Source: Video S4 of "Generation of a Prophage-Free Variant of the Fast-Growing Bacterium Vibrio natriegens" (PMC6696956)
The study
The authors examine two prophage regions, VNP1 and VNP2, on the first chromosome of the fast-growing marine bacterium V. natriegens ATCC 14048. They make strains lacking one or both and compare them with the wild type.

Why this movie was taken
To follow each prophage in living cells without the other. Left panel: Δvnp2 cells with the VNP1 major capsid protein fused to mCherry. Right panel: Δvnp1 cells with the VNP2 major capsid protein fused to mCherry. Cells grow in microfluidic chambers in BHIN medium at 30°C with the DNA-damaging agent mitomycin C (0.5 µM in the video legend, 1 µM in the related figure legend). Phase contrast (grey) is merged with mCherry fluorescence (red), which reports the tagged capsid protein. Each panel has its own clock: left 2 to 186 min, right 2 to 358 min, so the two are not matched in time at the end. Scale bars 5 µm; the panels differ in magnification.

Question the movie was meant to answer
Does capsid reporter signal appear in either strain, when and where, and how do the cells look over time?

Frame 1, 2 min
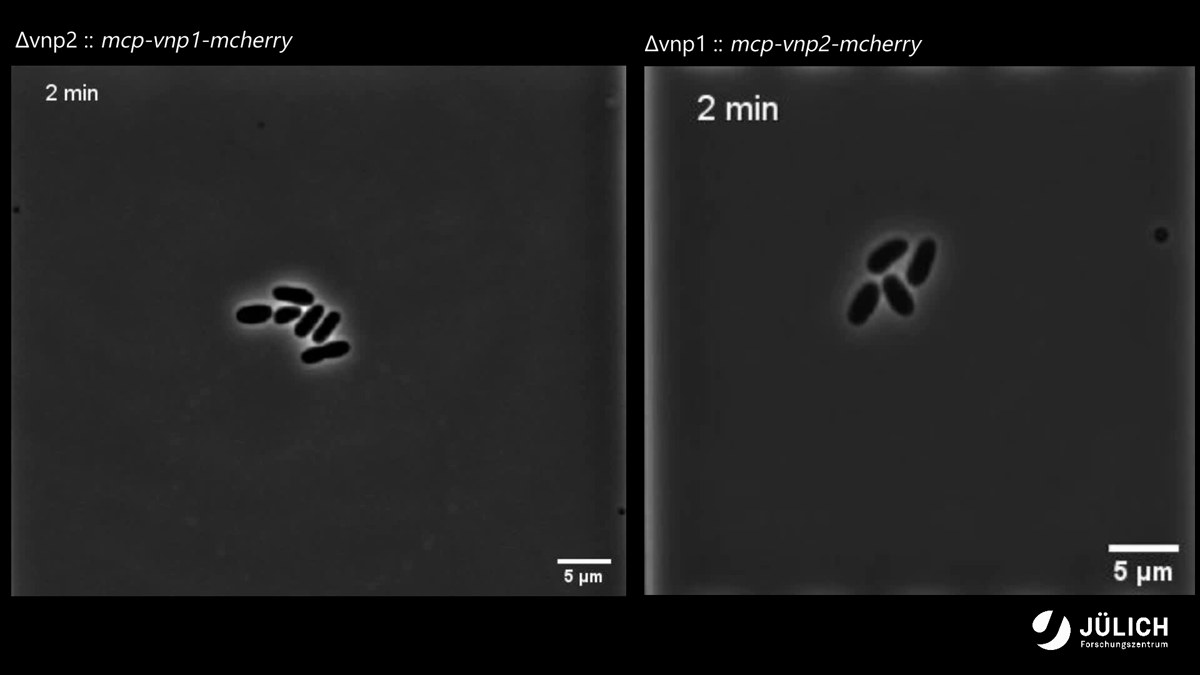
Each V. natriegens cell here is a lysogen carrying one of its two prophages, VNP1 in the Δvnp2 strain and VNP2 in the Δvnp1 strain, so each phage must act without the other. In well-studied lysogens, a repressor keeps the prophage's lytic genes silent and the host copies it passively with its chromosome. Mitomycin C crosslinks DNA; RecA then assembles on the exposed single strands and triggers the SOS response, which halts division and, in many prophages, inactivates the repressor. The phage genome is then excised and replicated, capsids are built, and the host is lysed. Whether VNP1 and VNP2 follow this route is what the experiment probes. Major capsid protein is usually made late, so capsid-mCherry should report commitment to particle production rather than the first moment of induction.

At 2 min both prophages appear silent: no capsid-mCherry is visible in the small Δvnp2 cluster or in the four Δvnp1 cells, although weak expression could fall below the display threshold. The cells are short, plump rods, uniformly phase-dark, which indicates intact envelopes and dense cytoplasm. One Δvnp2 cell is pinched at its middle, probably finishing a division. Nothing yet shows filamentation or lysis, so any DNA damage has not visibly altered the cells.

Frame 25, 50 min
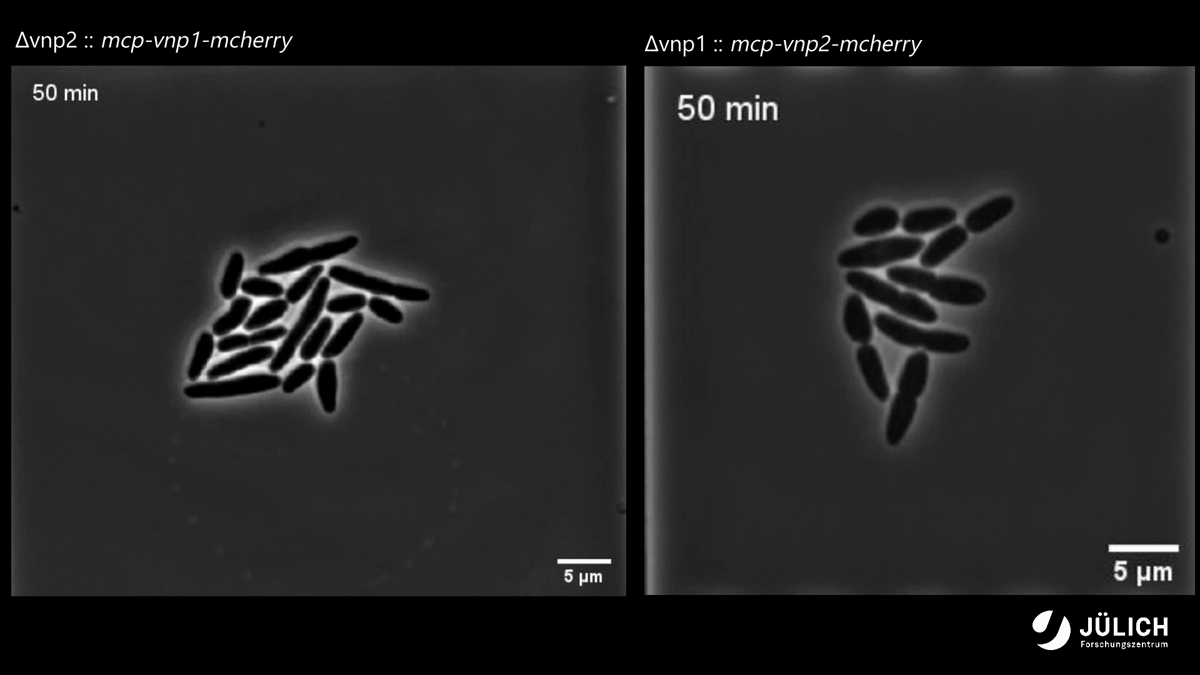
Both lysogen strains are still growing and dividing, but division is starting to lag behind elongation in some cells, probably the first visible sign of DNA damage. The pinched Δvnp2 cell did complete its division by 10 min, and that cluster has roughly tripled in number, to about 18 cells. From about 42 min a few of its cells stand out as unconstricted or barely constricted rods, now around 9 µm long, beside short siblings that keep separating. In *E. coli*, SOS induces SulA, which blocks the FtsZ division ring while wall synthesis continues; a similar checkpoint is plausible here. Cell-to-cell differences would fit chance variation in crosslinks. The Δvnp1 cells have also nearly tripled; several are longer, but many carry midcell constrictions, so delayed division is less clear there.

Neither strain shows capsid-mCherry, and all cells remain phase-dark and intact. Filamentation therefore precedes detectable capsid production, and elongation alone does not show that either prophage has been induced.

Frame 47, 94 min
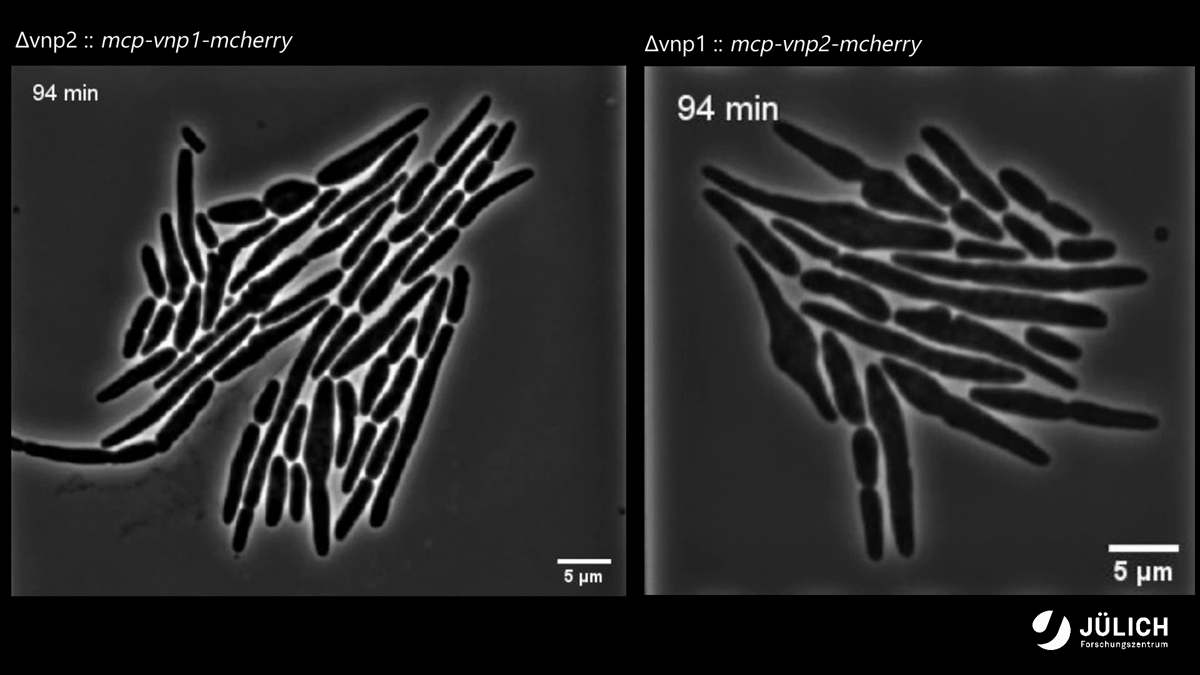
Growth continues in both strains while division falls further behind, so the damage response now shows clearly in Δvnp1 as well. Cell number rises to roughly 60 in Δvnp2 and only doubles to about 25 in Δvnp1, where many cells are filaments and the longest exceed 15 µm. Short cells still separate in both strains, so the block is uneven. Many filaments bulge near the middle with tapered arms. There, wall synthesis probably keeps widening the cell around stalled division sites or unsegregated DNA.

Between 90 and 94 min one Δvnp2 cell lyses: a long, thick, spindle-shaped filament near the colony edge is intact and phase-dark at 90 min, and by 94 min only a gap with granular debris remains while its neighbours persist. A companion movie makes a phage burst likely. There, under mitomycin C, wild-type cells burst while the colony is still open, whereas cells lacking both prophages filament without any visible burst at that stage. No capsid-mCherry is visible here in either strain, so VNP1 cannot yet be blamed; if it is responsible, its capsid fusion was too dim or too immature to see.

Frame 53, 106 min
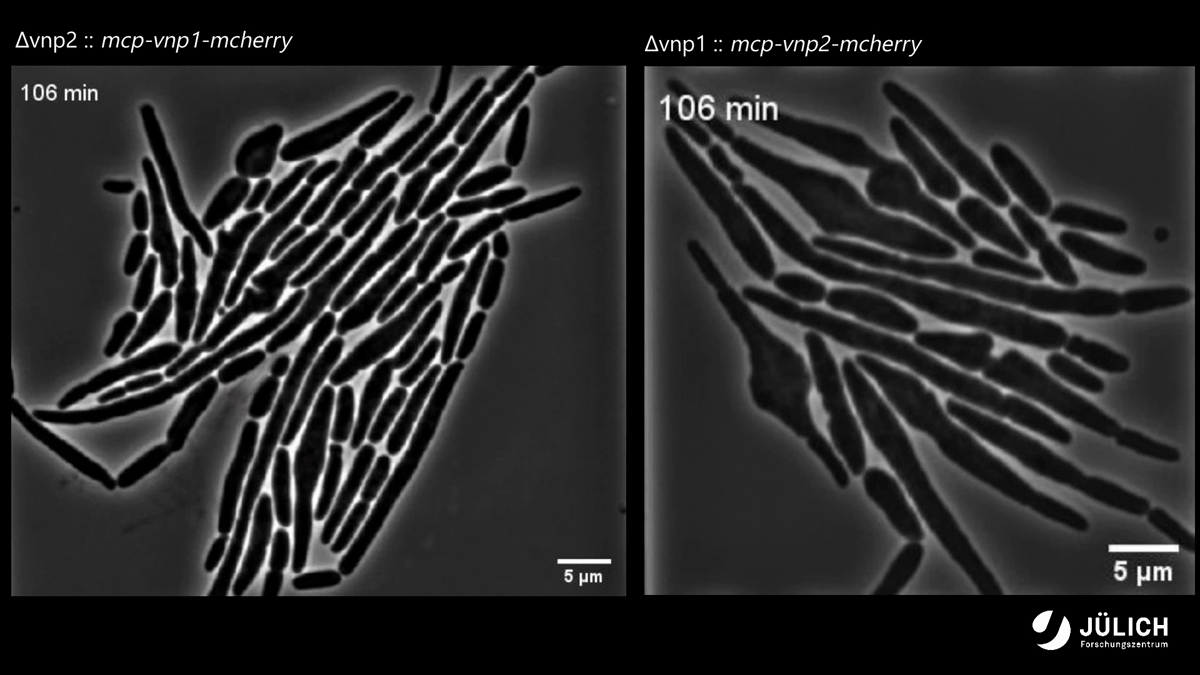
Filaments in the Δvnp1 colony are now dividing again, so the block on division is leaky or being relieved in some of them. One thick filament cuts through its swollen region: a notch on one side at 94 min deepens through 98 and 102 min, and by 106 min two blunt-ended cells appear separate. Several other long filaments instead constrict near a tip and cut off a short rod, leaving most of their length undivided. In *E. coli* filaments recovering from DNA damage, short cells bud from the tips, where intact chromosomes have segregated and Min and nucleoid occlusion permit a ring. Something similar is plausible here, though DNA is not labelled. The bulges in other filaments persist and some widen, so recovery is uneven.

The Δvnp2 cells keep multiplying and spread past the field edge; one swollen cell at the colony margin becomes rounder but stays phase-dark. The first hint of VNP1 capsid is a trace of mCherry, at the limit of detection, in the debris where the thick filament burst; it appears at 98 min and covers more of the debris by 106 min, when a second spindle-shaped filament may also carry a trace. The burst cell had therefore probably made capsid whose mCherry matured only afterward. No new lysis is clear, and Δvnp1 shows no capsid signal.

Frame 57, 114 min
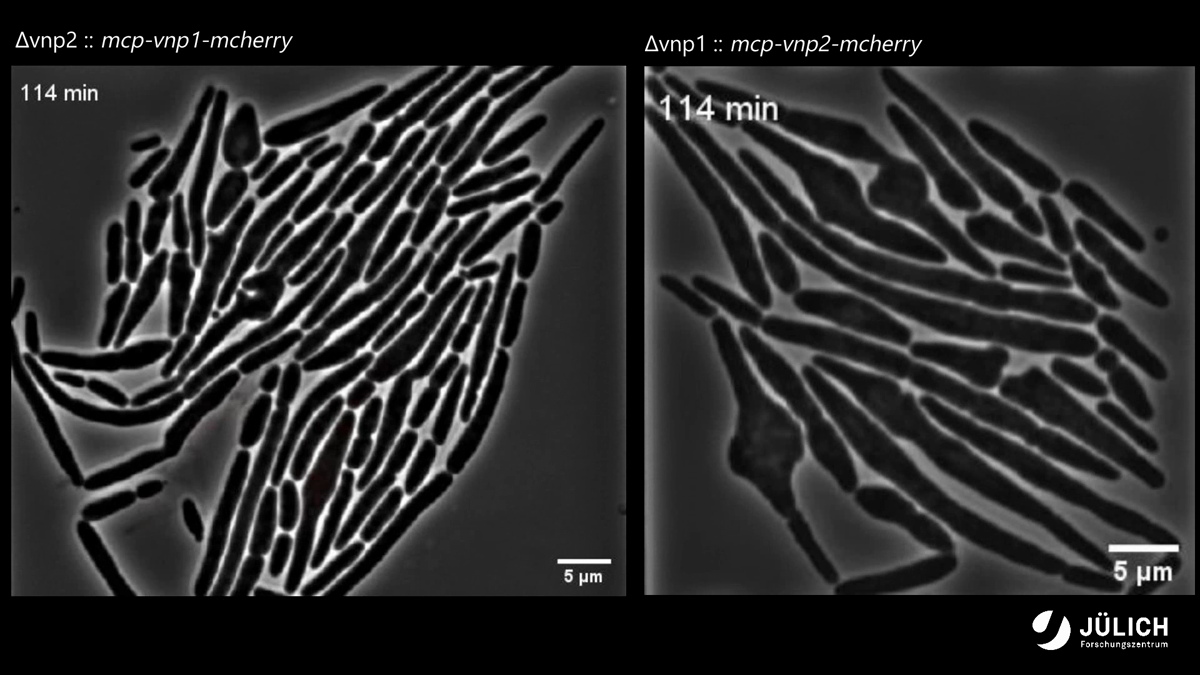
VNP1 is now in its late program inside living Δvnp2 cells. Capsid-mCherry, at most a trace at 106 min, is faint at 110 min and clearer by 114 min in a thick, spindle-shaped filament in the lower part of the colony. The two cells lined up beyond its tip also show a trace by 114 min. They are probably sisters: the short one was cut off between 110 and 114 min from the tapered end of the longer one. Because mCherry must mature before it fluoresces, synthesis of the capsid fusion probably began earlier. The diffuse signal fits free subunits or many unresolved capsids, and does not by itself show assembled phage. All three cells are still phase-dark, so none has lysed.

The debris of the filament that burst by 94 min brightens over the same minutes with no intact cell around it, which strengthens the case that it died making VNP1. Most other cells show no clear signal, including other filaments and the rounded cell at the colony margin, so DNA damage and swelling do not reliably bring on capsid production.

The Δvnp1 cells show no VNP2 capsid signal. Their filaments keep elongating and cutting off short rods near the tips, while one bulge at the colony edge widens further.

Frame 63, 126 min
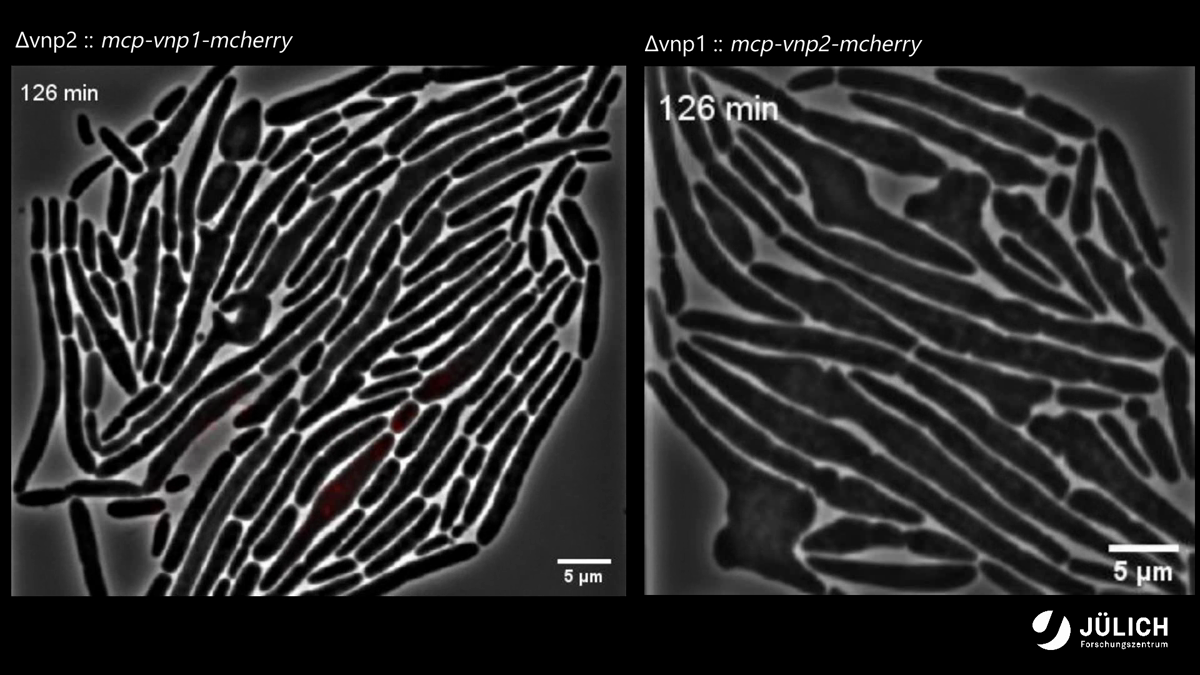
VNP1 capsid production strengthens but remains confined to a few Δvnp2 cells. The capsid-mCherry in the spindle-shaped filament becomes patchy, perhaps because capsid protein clusters or the nucleoid excludes it. The short cell beyond its tip is clearly labelled by 118 min and the longer one by 122 min. All three are still phase-dark and intact at 126 min, so the spindle cannot have infected the other two. The filament that burst by 94 min could have released phage nearby, but these cells carry VNP1 themselves, and a resident repressor usually blocks reinfection. Inherited damage or an already-induced prophage is more likely.

The debris of that earlier burst keeps brightening as growing cells close the gap around it. Since no host remains, this probably reflects mCherry maturing after death together with concentration by crowding. Signal along the rods bordering the gap may be this debris lying against them.

Δvnp1 cells show no VNP2 capsid signal, although the edge bulge swells into a paler, blocky mass and another becomes lobed. Severe deformation therefore still proceeds without detectable capsid.

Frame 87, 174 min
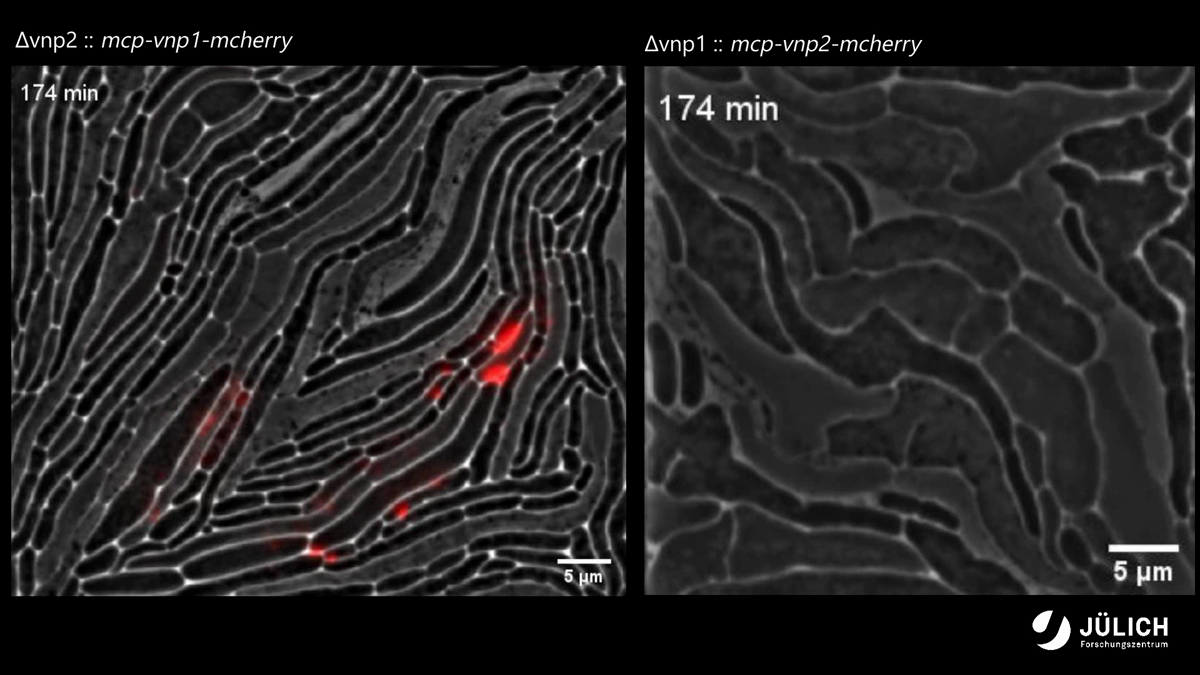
VNP1-producing cells burst. Between 126 and 130 min the labelled spindle-shaped filament and both labelled cells beyond it lose their phase-dark bodies within one 4-min interval, leaving gaps dotted with capsid-mCherry. Phage lysis enzymes probably opened their envelopes, although plaques or particles would be needed to prove infectious virus. Such close timing fits a shared lysis clock, with the two probable sisters induced together. Neighbours then close the gaps, and the residue becomes compact, much brighter patches by 150 to 174 min, probably through crowding and mCherry maturation, so bright signal need not mean fresh synthesis.

Death also spreads beyond detectable producers. Many unlabelled Δvnp2 cells turn pale, speckled and ghost-like. In Δvnp1, a very wide filament vanishes between 142 and 146 min, leaving an empty gap, and other filaments widen enormously and pale. A few instead contract and darken within one interval, one at 154 min with a bright bleb and others at 158 min, then relax 4 min later, as if water left and re-entered. VNP2 capsid stays undetected. In a companion movie, cells lacking both prophages also balloon, pale, darken abruptly and break down under mitomycin C, so DNA damage alone can produce these changes, though phage lysis is not excluded here.

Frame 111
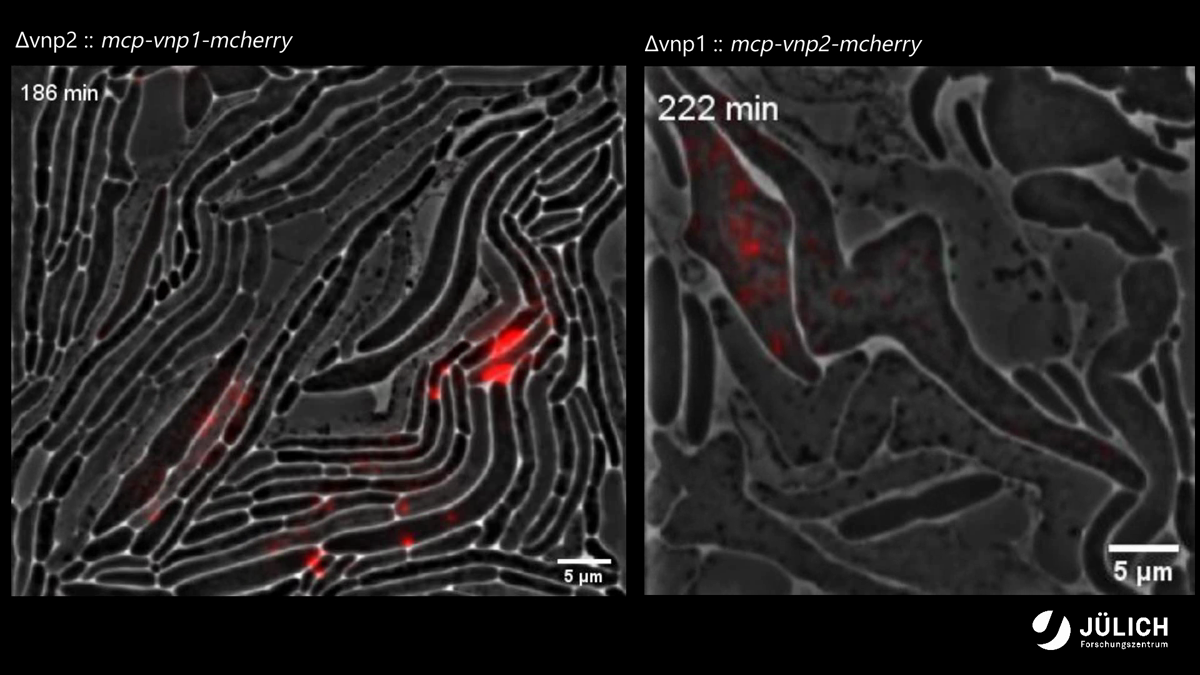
VNP2 now also enters late gene expression, in Δvnp1 cells that no longer carry VNP1, so it does not need the other prophage to make capsid. Capsid-mCherry is barely a trace in one hugely swollen filament at 186 min, clearer by 198 min, and strong and patchy by 222 min. A bent filament beside it shows a trace from about 210 min and is weakly labelled by 222 min. This comes 75 to 80 min after VNP1's first signal in an intact cell, perhaps because VNP2 is induced less readily or its capsid protein is diluted in such large cells. Both filaments still have intact outlines, so capsid-linked lysis is not yet shown for VNP2.

Unlabelled Δvnp1 cells die meanwhile: several pale filaments break down into speckled debris between 182 and 186 min, and a swollen oval cell, lined with dark granules, loses its boundary between 218 and 222 min. Cells lacking both prophages break down into similar speckled debris in a companion movie, so DNA damage alone can explain this, although undetected phage lysis remains possible.

In Δvnp2, more gaps open before its recording ends at 186 min, while the bright VNP1 patches persist, as expected of stable residue.

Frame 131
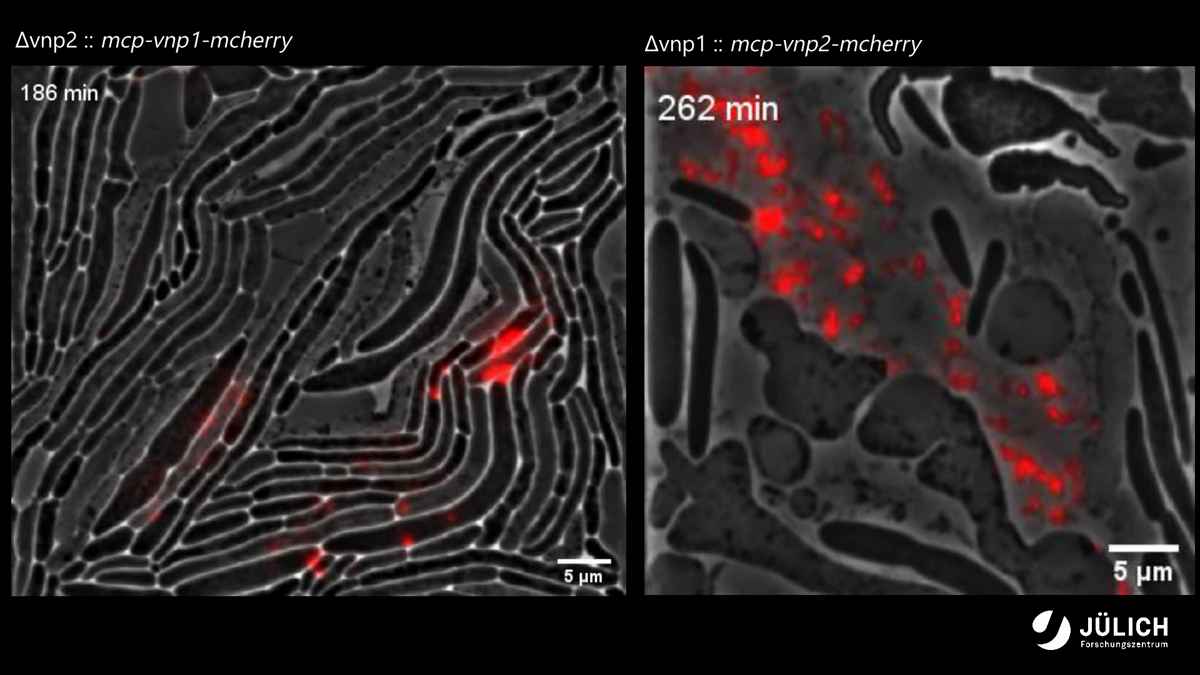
VNP2 now completes its cycle as far as this reporter can show: both capsid-producing Δvnp1 filaments burst, so VNP2 does not need VNP1 for capsid-linked lysis. The bent, weakly labelled filament goes first, between 234 and 238 min. Its brighter neighbour stays intact at 242 min, then collapses by 246 min, 60 min after its first trace of capsid. Lysis is therefore not set by reporter brightness alone; a phage holin-endolysin timer is plausible, although envelope failure in such swollen cells could contribute.

Capsid-mCherry spills out as clumps that hardly move and brighten through 262 min without a host cell around them. Continued mCherry maturation probably explains this, and the clumps look like aggregates or membrane-bound material rather than freely diffusing virions.

Nearby short rods remain phase-dark and unlabelled. Pale cells round up or become lobed, suggesting weakened walls or released crowding, and an unlabelled filament fades by 254 min, so death still extends beyond detectable producers. The Δvnp2 recording has ended and adds nothing.

